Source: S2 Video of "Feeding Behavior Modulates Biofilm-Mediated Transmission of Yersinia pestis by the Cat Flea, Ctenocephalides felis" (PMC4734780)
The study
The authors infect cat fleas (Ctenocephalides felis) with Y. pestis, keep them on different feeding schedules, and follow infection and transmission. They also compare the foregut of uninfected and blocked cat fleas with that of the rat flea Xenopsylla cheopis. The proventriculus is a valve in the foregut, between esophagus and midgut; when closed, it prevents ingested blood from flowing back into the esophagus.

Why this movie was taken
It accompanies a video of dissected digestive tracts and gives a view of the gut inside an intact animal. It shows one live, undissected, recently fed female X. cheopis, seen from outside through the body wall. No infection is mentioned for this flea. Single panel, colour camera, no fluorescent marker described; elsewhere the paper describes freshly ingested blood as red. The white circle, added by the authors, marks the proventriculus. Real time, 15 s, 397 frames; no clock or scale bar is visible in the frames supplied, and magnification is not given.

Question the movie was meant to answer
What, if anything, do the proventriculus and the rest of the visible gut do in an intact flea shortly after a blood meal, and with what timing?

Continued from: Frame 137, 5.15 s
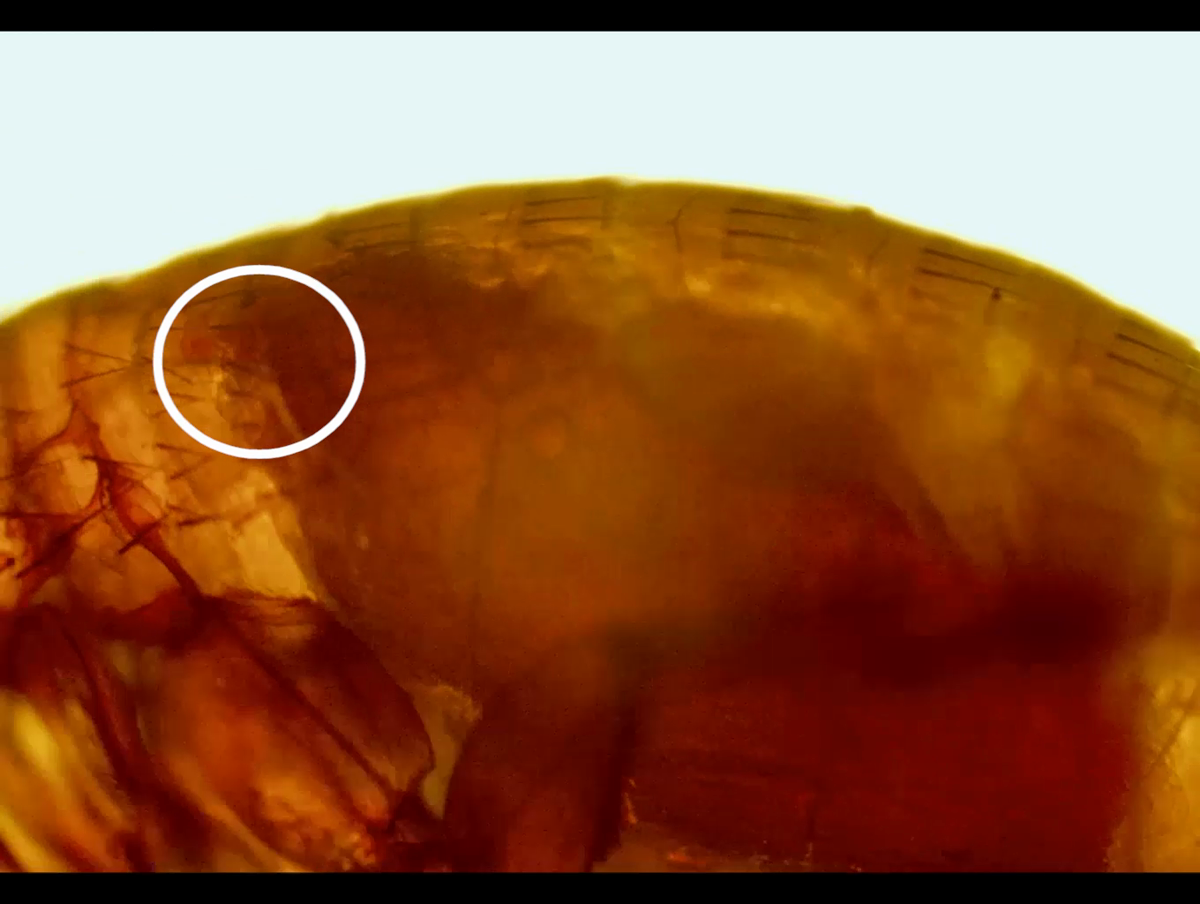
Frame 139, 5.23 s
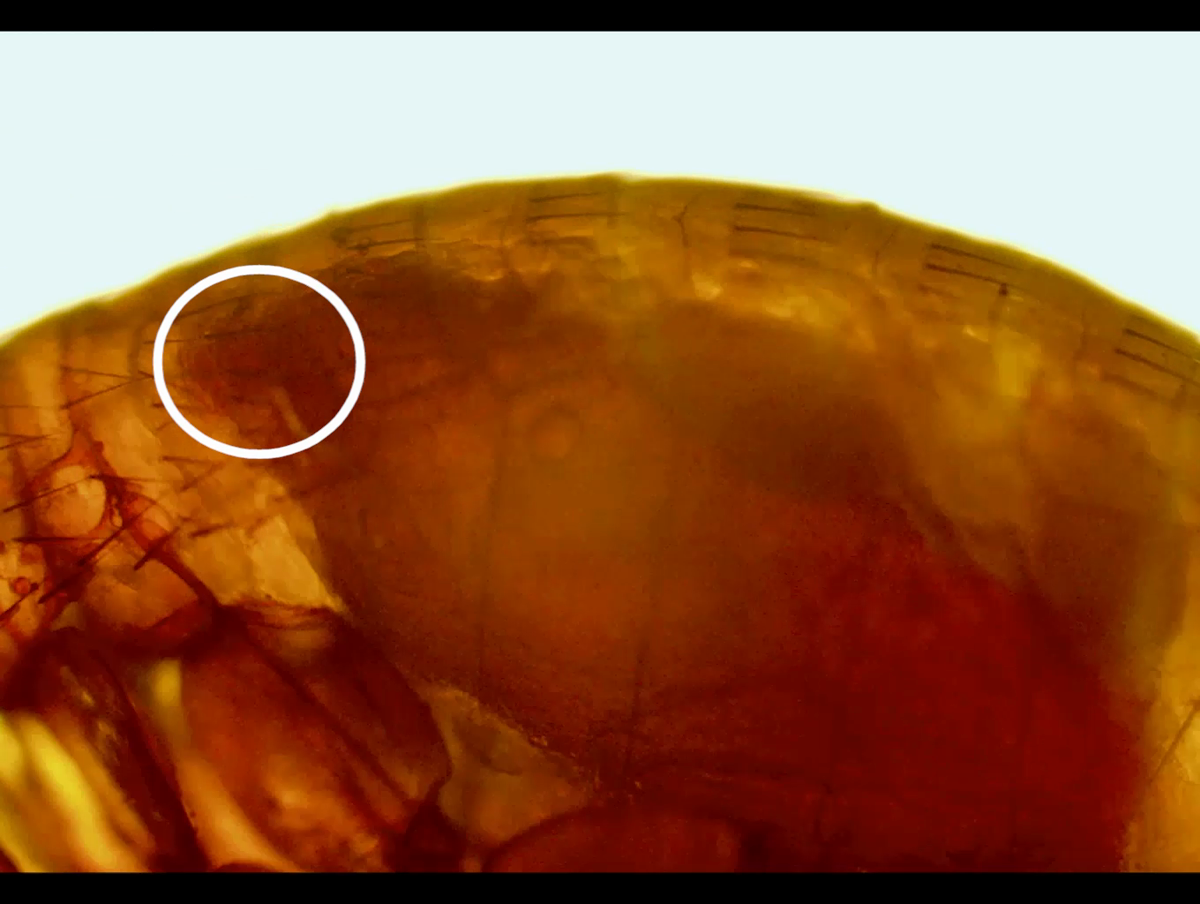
The proventriculus region refills with blood while the flea is still struggling. Inside the circle, the small tinted patch on the thoracic side spreads and joins the dark abdominal material by 5.19 s, and by 5.23 s a rounded, blood-coloured mass fills most of the previously pale area. A pale bar beside the valve barely shifts meanwhile, so sliding tissue cannot explain the change, and the patch at 5.15 s was probably the start of this refill. The filling takes less than about 0.1 s, fast enough for the roughly 0.4 s beat. The valve muscle probably relaxed and let blood in, though pressure from the flexing body could have helped; the direction of flow is not resolved.

The midgut meal's upper edge keeps its shape, so no large squeeze accompanies the refill. The leg swings down off the meal, confirming that the dark streak was leg, while the thorax tips further and the gap between the coxae reopens.

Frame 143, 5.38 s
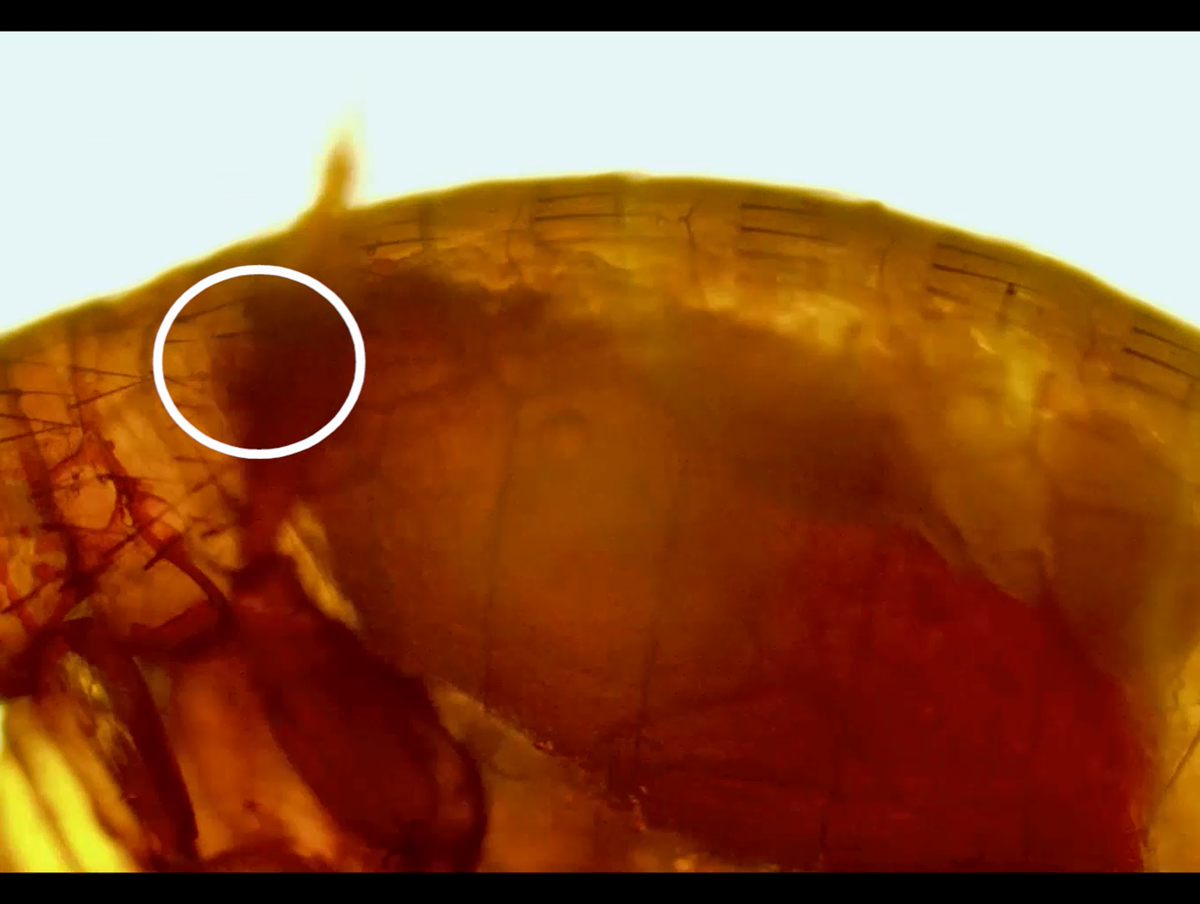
The flea swings a hind leg upward and forward, folding it over her flank and across the valve. By 5.30 s a blurred shadow sweeps over the lower front and middle of the abdomen. By 5.38 s the dark, probable femur lies along the coxa with its knee uppermost, while the next segment, probably the tibia, extends past the valve and its tip projects beyond her back. Leg muscles must drive most of this, since the thorax moves only slightly. Other work describes a raised femur before a jump, but a kick or brushing at whatever holds her fits as well.

The proventriculus region stays blood-filled through 5.27 s and largely so at 5.30 s, when its thoracic edge may be drawing back slightly. The much darker circle at 5.38 s is leg, not further filling, so the beat can no longer be followed. The midgut meal's rear and upper edges hold their shape, so no new squeeze is visible.

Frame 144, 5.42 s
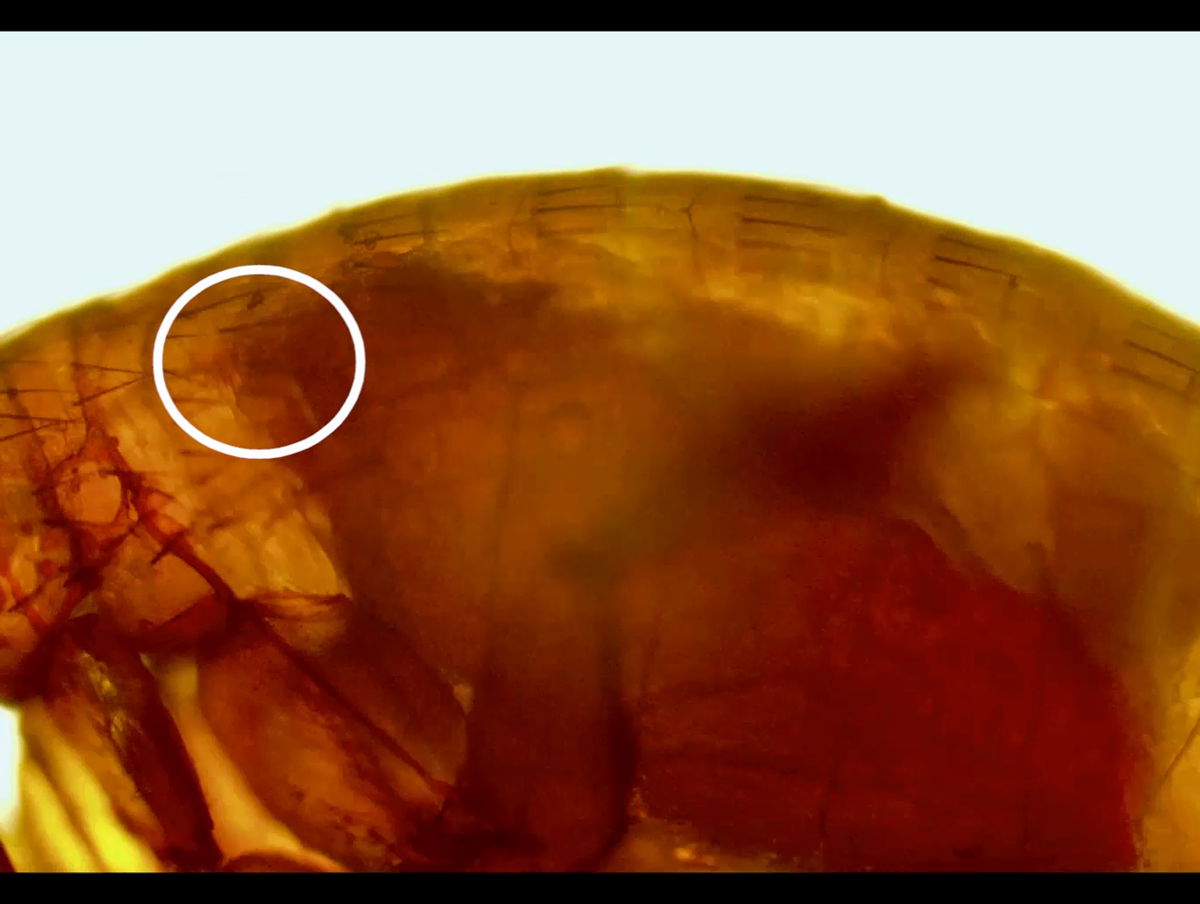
The flea swings her hind leg back off the valve and out along her flank in about 0.04 s, returning it almost to its 5.08 s pose. The folded segments leave the coxa and the tip beyond her back is gone, while a broad, probable femur now hangs across the lower front of the abdomen and a blurred streak, probably the distal leg, lies over the upper flank. Repeating this pose after about 0.34 s favours rhythmic kicking or brushing over the jump preparation I allowed for. The thorax hardly moves, so leg muscles probably drive the stroke.

The uncovered proventriculus region has largely lost the rounded, blood-coloured mass seen at 5.23-5.27 s: its thoracic side is pale, with a weaker tint toward the abdomen. It probably emptied as the valve contracted, which fits the roughly 0.4 s beat continuing through the struggle, but the leg hid the event and some tissue shift is possible. The midgut meal's edges hold their shape, so no squeeze is visible.

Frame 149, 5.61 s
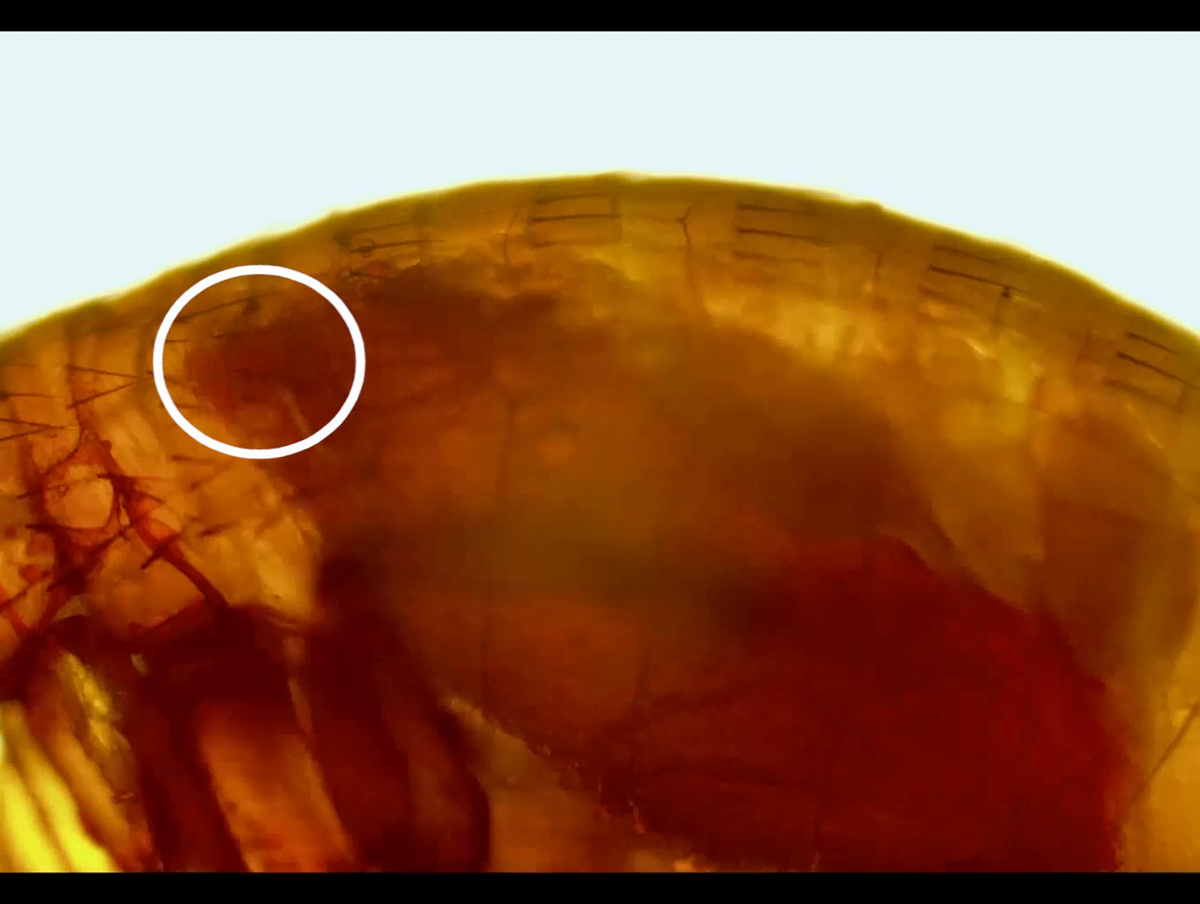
The proventriculus region refills with blood again, showing that its beat continues while the flea struggles. Inside the circle, the thoracic side is pale at 5.42 s, a small blood-tinted patch grows there through 5.45-5.53 s, and by 5.61 s a rounded, blood-coloured mass fills most of it. The pale bar beside the valve hardly shifts and no leg covers it, so blood has moved. The last comparable refill was at 5.23 s, giving about 0.38 s per cycle, close to the earlier estimate. Such regularity through irregular kicks favours the valve's own muscle rhythm over pressure from the flexing body, though flow direction remains unresolved.

The hind leg drops below the flank by 5.49 s, rises again by 5.53 s, then the coxae swing toward the head by 5.61 s, so kicking goes on with little thoracic movement. The midgut meal's upper and rear edges shift only slightly with the body, showing no new squeeze. If the earlier 2.7 s spacing holds, none would be due until about 6.7 s.

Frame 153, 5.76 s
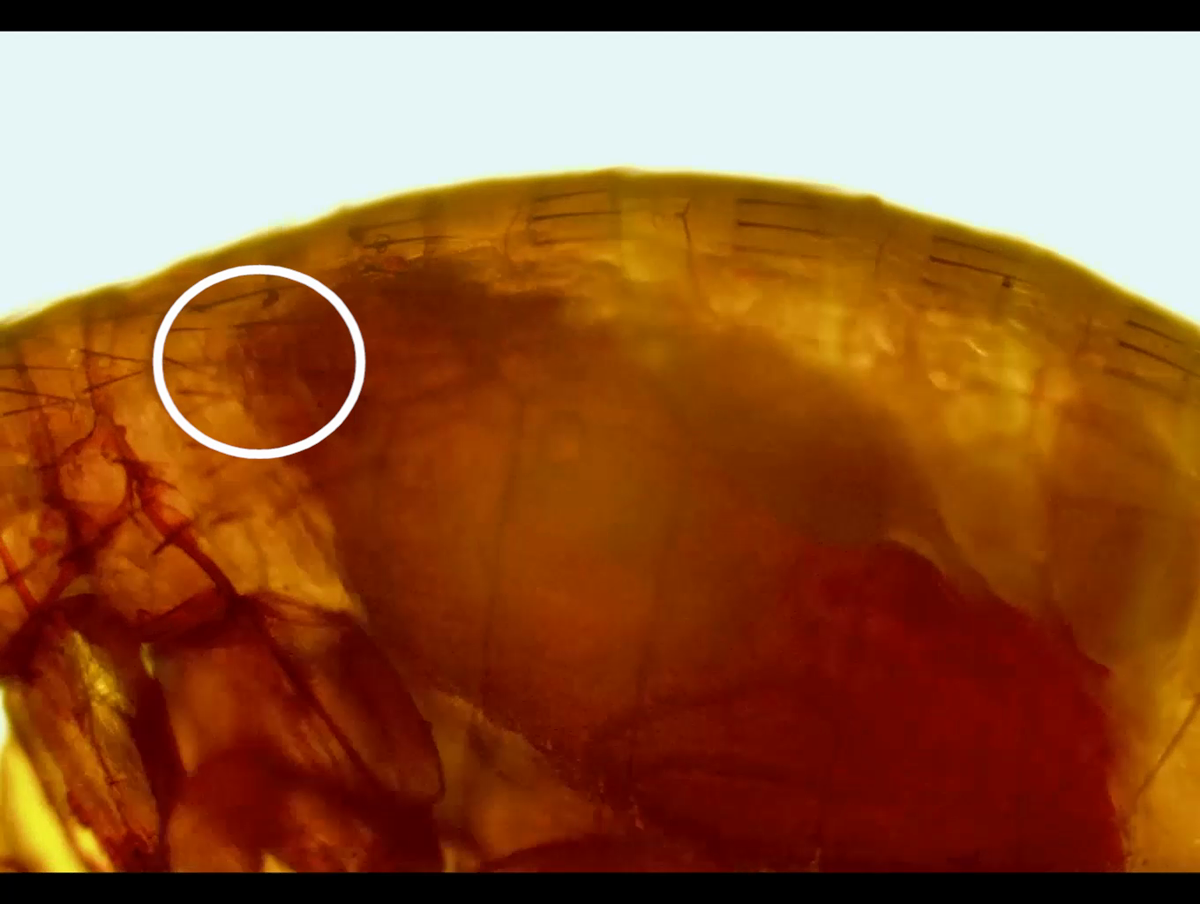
The proventriculus region empties again, this time in view, completing a beat while the flea kicks. The blood-coloured mass inside the circle still reaches well toward the thorax at 5.64 s. Its thoracic edge then retreats toward the abdomen through 5.68 and 5.72 s, and by 5.76 s the thoracic side is pale, with a tint left mainly on the abdominal side. The thorax shifts slightly the same way, but less than this edge does, and the leg passes mainly below the valve. The valve muscle probably contracted from its esophageal end and pressed blood back toward the midgut, as expected if it guards against backflow, though the lumen and flow are not resolved. The emptying takes about 0.1 s, similar to the refill, and fits the 0.38 s cycle.

The rear end of the midgut draws in during this struggle. It has been narrowing gradually since about 5.4 s, and by 5.76 s the meal's rear edge lies clearly farther forward relative to the abdominal plates, with light behind it. No notch moves forward from there, so this is not the travelling squeeze. It could be a local contraction of the rear wall or pressure from the flexing abdomen.

Leg muscles drive another stroke: distal segments fold up over the coxa, sweep across the abdomen, then drop below it, uncovering the translucent coxa. The dark patch crossing the midgut meal's upper edge at 5.72 s is leg shadow.

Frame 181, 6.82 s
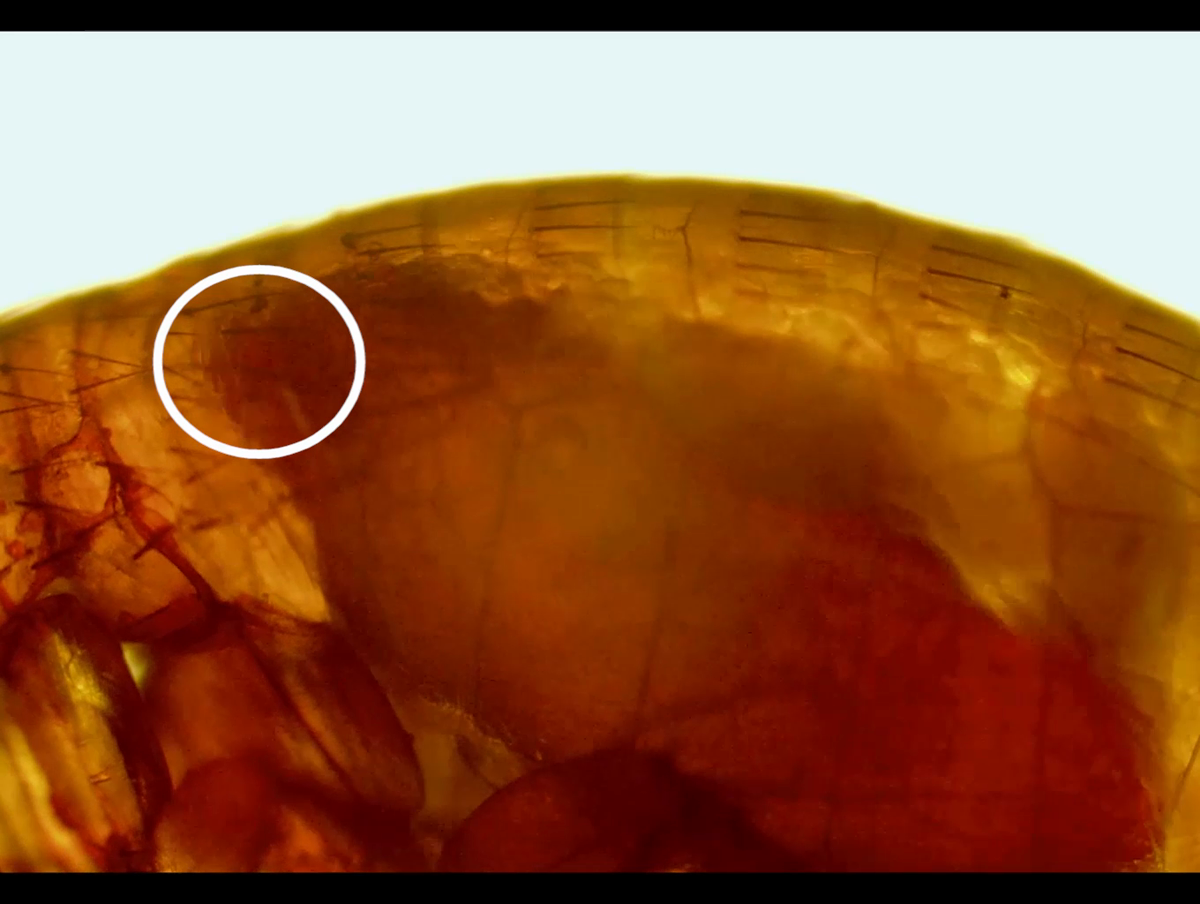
The midgut begins another travelling squeeze as the kicking subsides. Its rear end stays drawn in from 5.76 to about 6.4 s without any notch moving forward, so a local contraction, or lingering pressure from the flexed abdomen, still holds it. The wave itself then starts: the blood mass thins to a brighter red at its lower rear tip at 6.48 s, its upper rear edge has flattened by 6.63 s, with light along it, and by 6.82 s a pale notch has opened farther forward while the rear bulges backward. This again fits a contraction travelling toward the thorax, displacing blood around it and churning the meal. Onsets near 1.1, 3.85 and 6.5 s give about 2.7 s per wave. The struggle did not visibly reset this rhythm, although a possible edit at 4.92 s makes that second interval less certain.

The proventriculus keeps its faster beat, refilling near 6.06, 6.40 and 6.78 s and clearing near 5.85, 6.2 and 6.6 s, or about 0.37 s per cycle. The leg settles against the lower abdomen from 5.95 s and the thorax drifts only slowly, so kicking is not needed to drive either rhythm.

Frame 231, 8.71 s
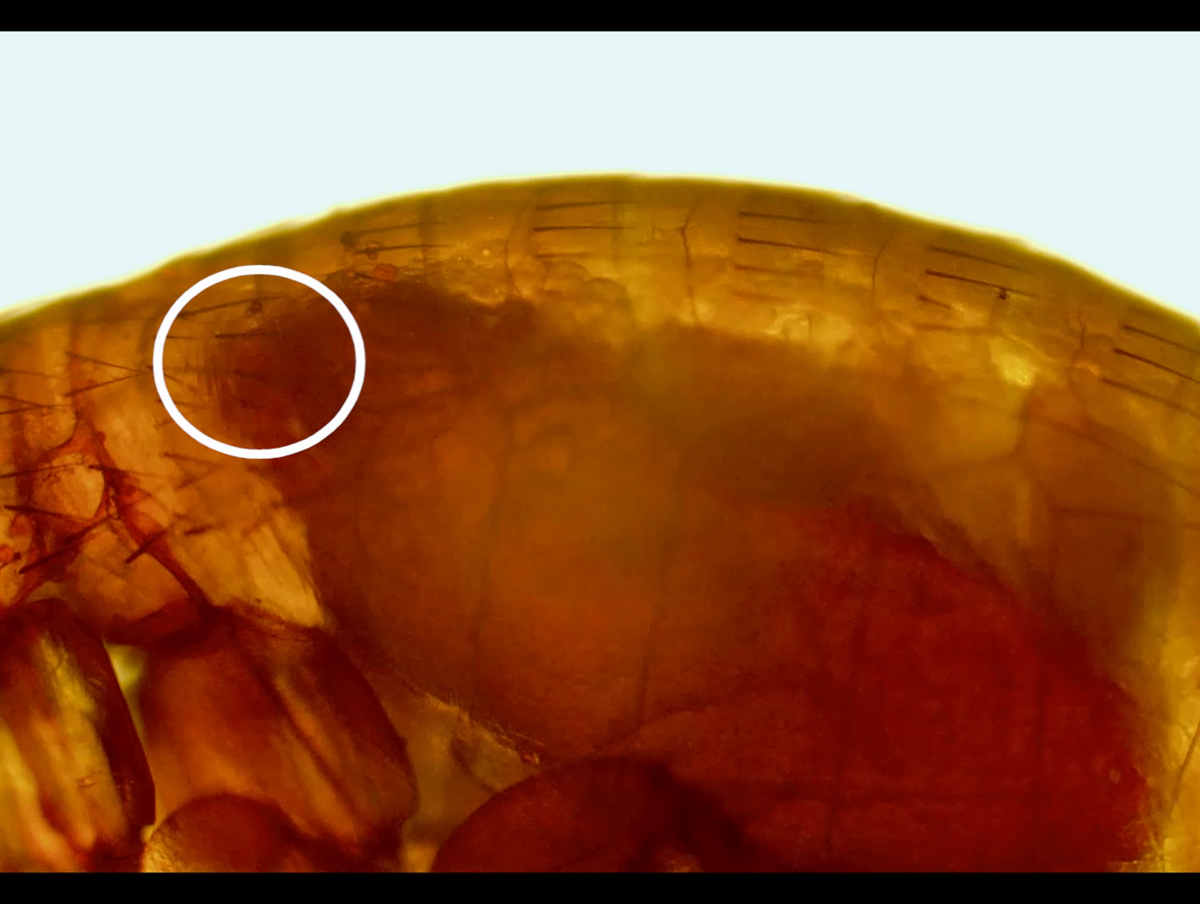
The midgut's squeeze completes its run to the thorax and the gut wall then rests, while the proventriculus beats on without a break. The pale notch on the meal's upper edge moves forward and closes by about 7.2 s. Light then appears along the lower edge at 7.2-7.5 s and reaches the coxae by about 7.8 s, while the dorsal edge nearer the valve pales at about 7.6 s. The leg bases hardly move, so the gut wall probably pulled away there. From a 6.5 s start, the wave has crossed the visible gut in about 1.3 s. From about 7.9 s the outline stays quiet; with about 2.7 s between waves, the next is due near 9.2 s.

The proventriculus region refills near 7.12, 7.52, 7.88, 8.22 and 8.64 s and clears after each, showing its fine striations when pale. The beat therefore stays close to 0.38 s both during the wave and in the rest after it. The refills at 7.88 and 8.22 s, after the wave has passed, leave the thoracic side somewhat paler than usual.

